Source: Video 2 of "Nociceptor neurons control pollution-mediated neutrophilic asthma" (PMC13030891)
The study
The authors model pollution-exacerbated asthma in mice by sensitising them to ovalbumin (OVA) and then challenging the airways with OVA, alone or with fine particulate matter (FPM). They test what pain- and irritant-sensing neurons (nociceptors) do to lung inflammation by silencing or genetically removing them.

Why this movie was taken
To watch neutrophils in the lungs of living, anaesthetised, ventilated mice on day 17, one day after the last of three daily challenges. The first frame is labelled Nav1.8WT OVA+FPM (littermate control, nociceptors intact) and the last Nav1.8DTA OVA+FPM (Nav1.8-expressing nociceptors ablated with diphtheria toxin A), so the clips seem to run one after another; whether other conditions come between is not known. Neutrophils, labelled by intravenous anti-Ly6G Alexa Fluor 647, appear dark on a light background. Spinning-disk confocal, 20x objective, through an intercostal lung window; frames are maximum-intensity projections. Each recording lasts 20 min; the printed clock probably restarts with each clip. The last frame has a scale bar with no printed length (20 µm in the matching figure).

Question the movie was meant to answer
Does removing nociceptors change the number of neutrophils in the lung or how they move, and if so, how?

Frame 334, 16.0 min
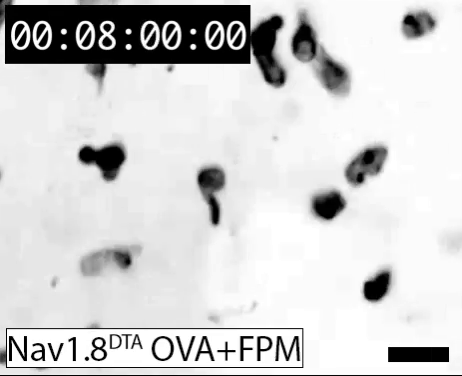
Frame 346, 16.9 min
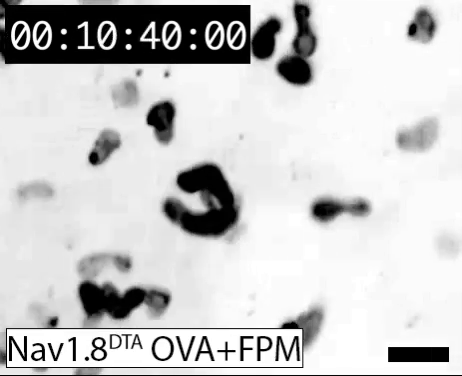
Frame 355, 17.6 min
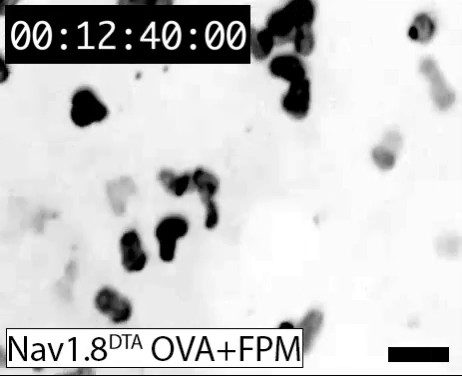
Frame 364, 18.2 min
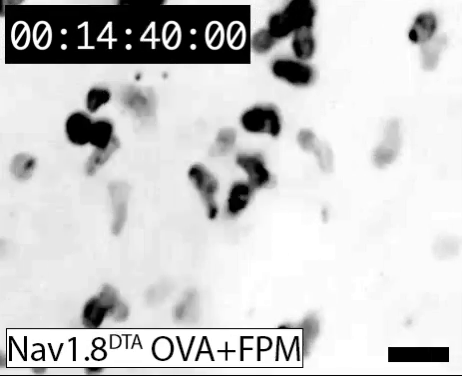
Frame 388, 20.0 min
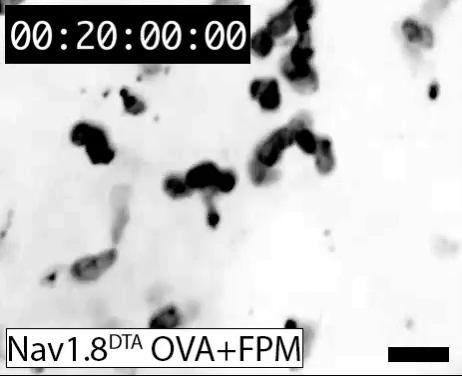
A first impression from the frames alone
A neutrophil anchored by its tail repeatedly catches other cells at the opposite end. From 7:20 to 20:00 the tail tip barely moves, while strongly labelled cells lie against the body at 7:20, 9:20, 10:40, 12:40, 16:00 and 20:00 and the body is bare or nearly so at 8:00 and 18:00. Docked cells mostly lie across the tail axis, giving a repeated T. One reading is that the tail sits in a side branch and hooks the cell across a capillary junction, so passing cells pile up without dislodging it. The tail also changes from a slim process to a Ly6G-rich knob on a narrow neck, so the anchor remodels under load. A retained neutrophil acting as a reusable trap would be a simple mechanism for the repeated hold-ups, and here it works without Nav1.8 neurons.

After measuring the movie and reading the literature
Lung neutrophils pile up beside a stuck one
In one mouse lung, a single white blood cell with a tail-like end stayed put for about 13 minutes while others stood against its left side in 12 of 20 images, but whether it caught them or they would have paused there anyway cannot be told from this movie.

What cannot be shown comes first. There is no vessel label, depth or flow, so the side branch, capillary junction and adhesion are all untested. The one decisive test available, the same place before the cell arrived, is inconclusive.

What is seen is one neutrophil in one nociceptor-ablated clip. Its body appears at 6:40 and it keeps a tail from 7:20 to 20:00, in 20 images 40 s apart. The tip stays within about 6 µm. Others lie against its left side in 12 of 20 images, in five episodes, and against its right in 4 of 20. This survives other thresholds and boxes: 9-14 of 20, four or five episodes. Such repetition is rare in the field (top 0.24% of visited boxes), but the place was chosen because it stood out.

Did the held cell cause it? Before it came, cells were at the left site at 3:20, 4:00 and 5:20. Counting pale cells, the site was used in 3 of the 5 images from 3:20 to 6:00, against 14 of 20 later. Counting only dark cells, the change is 1 of 10 to 12 of 20, but 1 of 5 to 12 of 20 (p 0.16) once traffic had begun. Field-wide neutrophil area doubled. That favours a place already in use. Against it, local traffic was no higher when the site was occupied than when empty. Against a trap, stays are ordinary: 27% of other boxes have a mean stay at least as long. I put the ordinary reading at 55% and a true obstacle or trap at 25%.

The tail does vary, from an even process to a knob on a narrow neck, but reversibly: a ratio of 2 or more in 5 of 12 later images and none of 5 early ones. Two of those five are with the left side bare, so 'remodels under load' is not supported. Saturation prevents any claim about Ly6G. Cells also overlie or lie along the tail at 10:40, 11:20 and 15:20.

In the control clip one narrow-ended neutrophil is held throughout and has neighbours, but visits at its narrow end are matched by 11% of boxes. So holding occurs with nociceptors intact; gathering there is not established. One clip per genotype tests nothing about nociceptors.

The paper's Fig. 4L counts adherent cells but shows no docking; the checklist adds nothing. The nearest opened paper, PMC8089477, describes lung clusters enlarging as circulating neutrophils stop beside retained ones. What is left is a single reversible example on a tailed cell. Vessel labelling, depth and matched junctions would decide.

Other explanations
1) The held cell delays or catches others, by obstruction or adhesion: about 25%. For: 5 episodes in 20 images, returns after bare intervals, more dark cells than before, no link with local traffic. No multi-image stay was seen before arrival. Against: 3 visits before it arrived; stays no longer than at 27% of other boxes; n = 1; site chosen after the fact. Obstruction and adhesion cannot be separated.
2) Overlap of cells at different depths in the maximum projection: about 12%. For: no z data, plain overlap at 10:40 and 11:20. Against: contact at the same place with stays of 2-5 images.
3) Transmigrating cell with a trapped uropod: about 8%. For: narrow tail with knob. Against: no vessel marker, no net body advance in 13 min.
The load idea for the tail fails here: the ratio is 2.5-2.7 at 18:40 and 19:20, when the left side is bare.

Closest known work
Nearest, PMC8089477 (opened): after heat-inactivated E. coli, neutrophils retained on lung endothelium aggregate in clusters that enlarge as circulating neutrophils stop. Same: arrivals stopping beside retained neutrophils in lung microvessels. Differs: bacterial trigger and growing clusters; here cells come and go. New at most: reversible repeats on one tailed cell in an ablated, pollution-asthma lung, n = 1.
PMC12126238 (opened): deformation and prolonged transit in lung capillaries under 5 µm. Same: shape and residence. Differs: no docking in passages read.
PMC10431918 (opened): delayed uropod detachment and elongation in extravasating neutrophils. Same: stretched anchored rear. Differs: extravasation, no passing cells.
PMC8230032 and PMC4928115 (not opened, abstracts): neutrophil tethers under flow, longer and thinner; leads only.

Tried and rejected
My first draft said a busy junction explains most of it; withdrawn, because traffic does not predict docking and the before/after test is inconclusive. My draft said longer stays are what remain of the trap; withdrawn, since 27% of boxes match or exceed its mean stay. My draft neck widths (fixed image rows) were partly misread; replaced by tip-relative widths. Knob formed under load: rejected, see rivals. Blind side branch: not favoured, since cells overlie or lie along the tail at 10:40, 11:20 and 15:20, though depth is unknown. Drift: does not explain the stable tip. Body-edge leakage into the box: narrower boxes give the same pattern. WT match: 6 visits in 48 images at the narrow end, equalled by 11% of boxes; left of the body 4 (31%), right 2 (69%), below 3 (46%). This speaks against gathering being a general property of held cells, and equally fails to show gathering in WT. Genotype dependence: one clip each, untestable.

